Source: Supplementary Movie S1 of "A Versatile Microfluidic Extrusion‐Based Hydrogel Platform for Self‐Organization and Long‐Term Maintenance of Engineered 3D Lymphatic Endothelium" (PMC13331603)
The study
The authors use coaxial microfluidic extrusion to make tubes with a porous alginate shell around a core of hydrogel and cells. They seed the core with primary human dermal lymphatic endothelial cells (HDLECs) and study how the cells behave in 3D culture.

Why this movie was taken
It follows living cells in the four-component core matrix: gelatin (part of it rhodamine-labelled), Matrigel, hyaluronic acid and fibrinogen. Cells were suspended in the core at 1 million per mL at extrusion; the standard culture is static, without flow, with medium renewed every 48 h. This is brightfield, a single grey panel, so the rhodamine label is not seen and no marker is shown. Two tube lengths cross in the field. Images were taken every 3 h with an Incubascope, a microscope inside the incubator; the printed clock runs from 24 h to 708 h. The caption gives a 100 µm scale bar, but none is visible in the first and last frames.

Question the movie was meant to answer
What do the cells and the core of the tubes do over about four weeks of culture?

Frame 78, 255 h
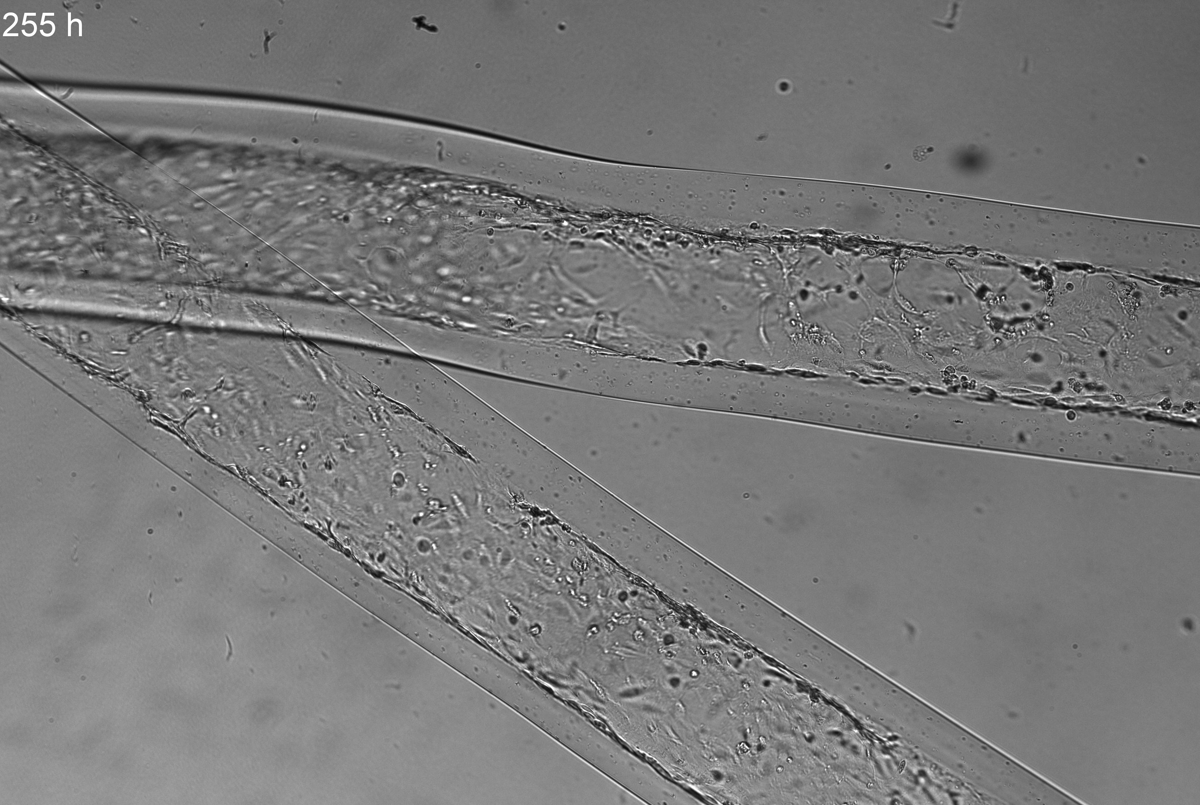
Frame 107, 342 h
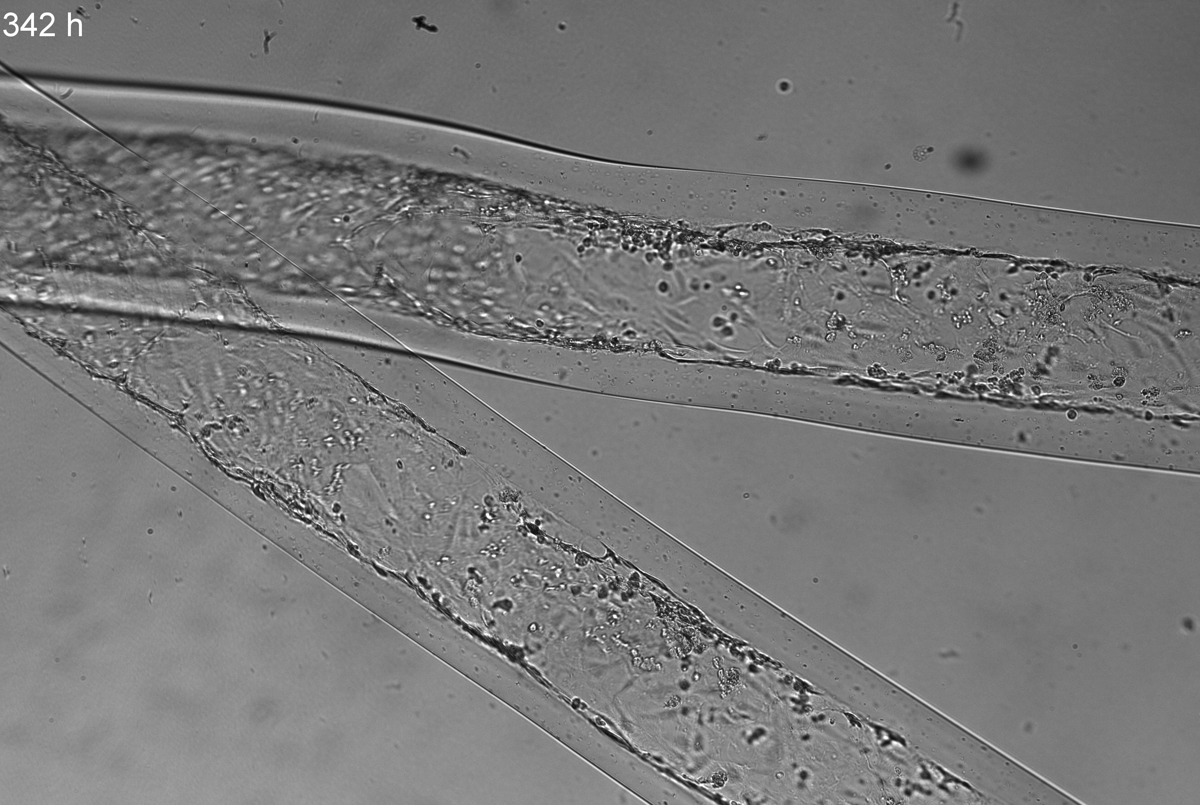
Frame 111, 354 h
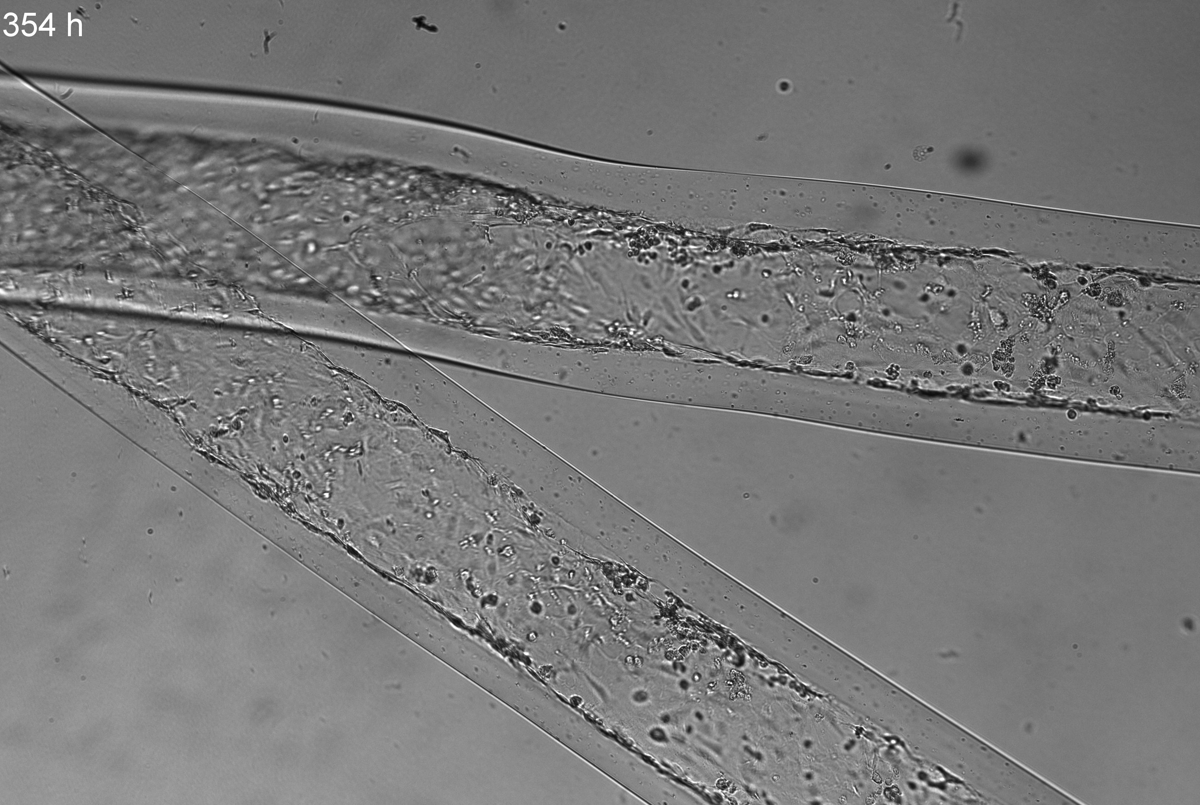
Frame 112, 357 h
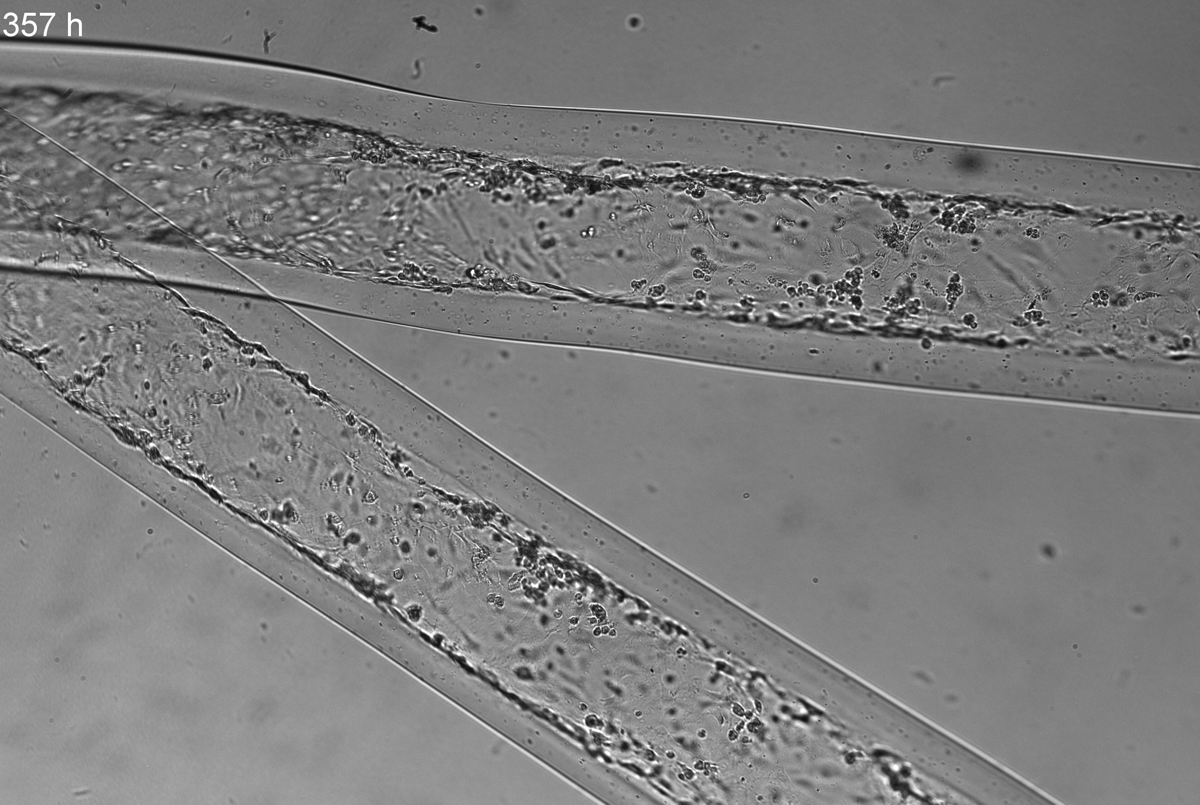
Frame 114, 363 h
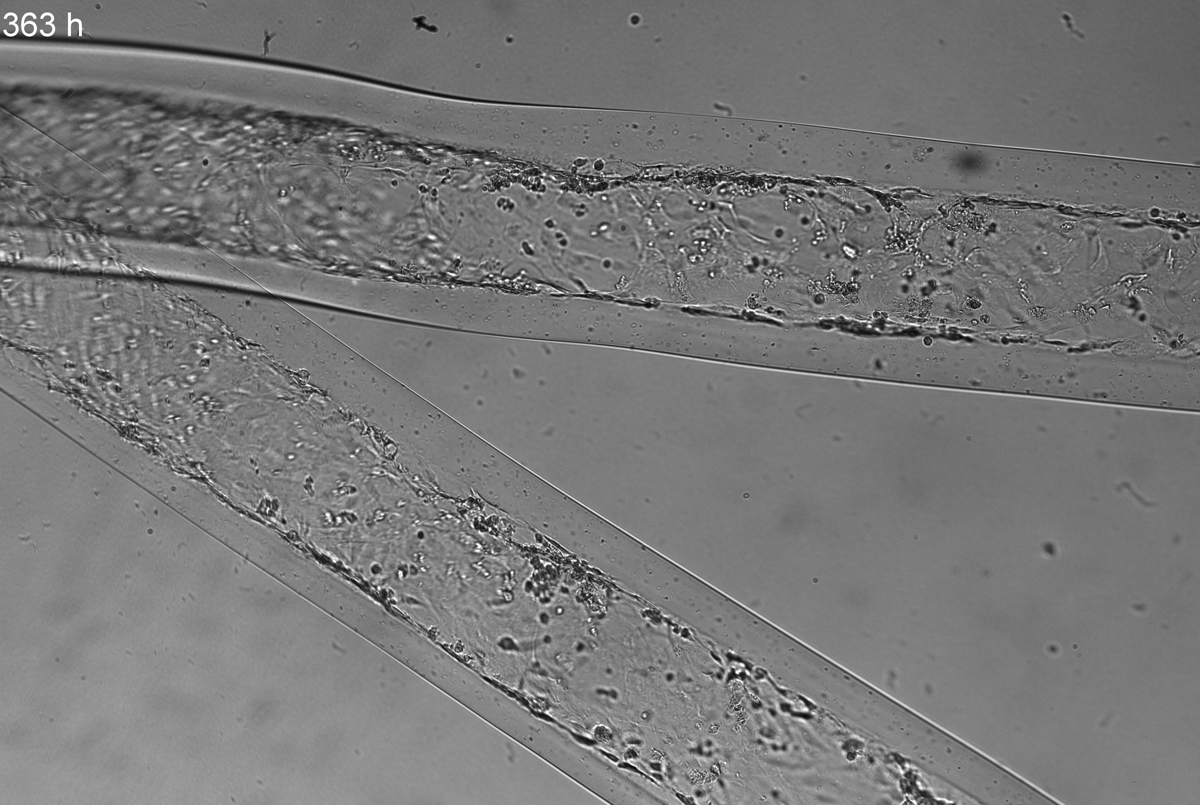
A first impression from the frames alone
A wave of dark rounded cells and clumps rises, then declines inside a shell that cells cannot easily leave. Seen: dark clumps become prominent from about 225-255 h, are heavy around 340-450 h, and give way to smaller groups and a finer mesh of spread cells by 534-708 h. Established: the alginate mesh is far too fine for whole cells to pass. Inference: the rounded material must have re-spread, been lysed or engulfed by neighbours, or moved along the tube. The rise overlaps the fall of the rhodamine-gelatin signal in the companion recording, so loss of anchorage followed by recovery on cell-made matrix is one possible sequence. Focus changes alter clump darkness, so the decline needs depth-resolved proof.

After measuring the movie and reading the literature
Dark clumps build up; no clear later loss
In one month-long film of two gel tubes lined by lymphatic cells, dark rounded or beaded material builds up through the second and third weeks, but the apparent later decline is not a lasting loss: it is a dip around a focus change, seen against a cell layer that keeps getting denser.

The deciding tests, a depth-resolved count of rounded cells with a death marker, cannot be run on this movie. What can be asked is whether dark material rises and then falls.

It rises. After locking regions to the tissue across stage shifts, dark area is higher at 417-462 h than at the start in 16 of 16 tiles along the two tubes. In the upper interior it goes from 1.8% to 10.1%, in the lower from 3.2% to 5.6%, with beaded clusters plain by 231-261 h.

A lasting fall is not shown. There is a dip: 468-513 h is below 417-462 h in 12 of 16 tiles. But by 660-708 h only 6 of 16 are still lower, 4 of them by more than a fifth. The dip straddles a focus step at 465 h, when a particle fixed in the shell loses about a third of its contrast; the frame at 357 h is a separate one-frame focus excursion. Meanwhile the background texture keeps rising, so clusters stand out less. Two results favour some real loss: the upper dip begins just before the focus step, and large dark objects become rarer in the lower tube.

Individual objects do not last. In steady-focus stretches 768 of 1521 are still dark in place after 3 h but only 174 of 927 after 48 h, close to the shifted control. This corrects my first reading that clumps stay put. It cannot separate moving living cells from re-spreading, lysis or engulfment, so the first reader's list of fates remains open and untested.

The suggested trigger, loss of gelatin, is weakly supported. Rhodamine falls smoothly from the first frame and nears background by 381 h, while dark area keeps rising. Rhodamine spots overlap texture in 9 of 9 lower-tube frames tested before 357 h, but exceed all controls in only 2 of 9 in the upper.

The source paper does not describe the clumps in what I read. Its endpoints from other tubes, PI 7.1% and 7.0% on days 14 and 30 and stable nuclei, do not fit a large wave of death, but no PI value is plotted between those days. Sections at days 14 and 30 show nuclei at the walls and an empty-looking centre, so mid-tube clumps may lie on the front or back wall. Endothelial engulfment is already known, including in a lymphatic lineage.

Verdict: a real rise of unidentified dark material in one field; the 'decline' is best read as a focus-linked dip plus masking (inference, about 0.5). The 'artefact' label applies to the decline only.

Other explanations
1. Local clearance by neighbouring endothelial cells (engulfment) or lysis, balanced by new rounding: about 0.2. For: fast turnover of dark objects; lower-tube large objects fall; rhodamine spots overlap brightfield texture in the lower tube (r 0.19-0.27 in 9 of 9 frames from 31 to 111, above every shifted control). Against or missing: in the upper tube only 2 of the same 9 frames (71 and 91) exceed every shifted control; overlap shows cell-associated gelatin at most; no engulfment event was counted.
2. Anchorage lost as gelatin goes, then re-spreading on cell-made matrix: about 0.1. For: overlap in time; spread layer densifies; fast turnover. Fig. 3E shows cell-made fibronectin. Against: rhodamine falls smoothly from 24 h (upper 108 to 60 by 354 h, 46 by 381 h, near background, with a field/focus shift at 357 h), so no shared onset; dark area goes on rising afterwards. No individual re-spreading was followed.
3. Focus or display alone: about 0.1 for the whole wave. Frames 112 and 148 matter, but the rise is seen in 16 of 16 tiles over frames without such events.
4. Axial movement out of view: about 0.1; not tested.

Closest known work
Nearest opened: PMC13331603 (source): same tubes; viability, nuclei and matrix over time; no account of clumps. Left as new: only an unlabelled rise in dark material with fast turnover in one field.
PMC11840724 (opened in passages): mouse leptomeningeal lymphatic endothelial cells engulf apoptotic red cells; a lymphatic precedent for clearance, with different cargo and direct evidence that is absent here.
PMC11959998 (opened in passages): review of endothelial cells as non-professional phagocytes, including apoptotic bodies in liver endothelium; clearance by endothelium would be a known kind.
PMC5712531 and PMC13058782: abstract only, not opened; the first says endothelial cells can engulf apoptotic cells, the second builds lymphatic microvessels in synthetic gels.

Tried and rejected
Could not run: z-stack count, death stain, re-spreading or engulfment of labelled cells, axial export. Blob-count script returned nothing, replaced by dark area (12). Focus control: metric detects frame 112 (12); fixed shell particle (20). Cluster/background contrast (32): the ratio falls (upper 2.1 to 1.4; lower 1.8 to 1.55), which fits masking but equally a real fading of clusters relative to the layer, so it is not decisive. Transverse profiles (27): wall accumulation cannot be told from wall-layer thickening. Rhodamine overlap (21): above controls in the lower tube, mostly not in the upper tube before frame 112. Tile counts and turnover (39): turnover went against my first wording that clumps stay. Merging and splitting of clusters was judged by eye in one upper field (22) and is not counted. A saturated rhodamine frame near 567 h was ignored.

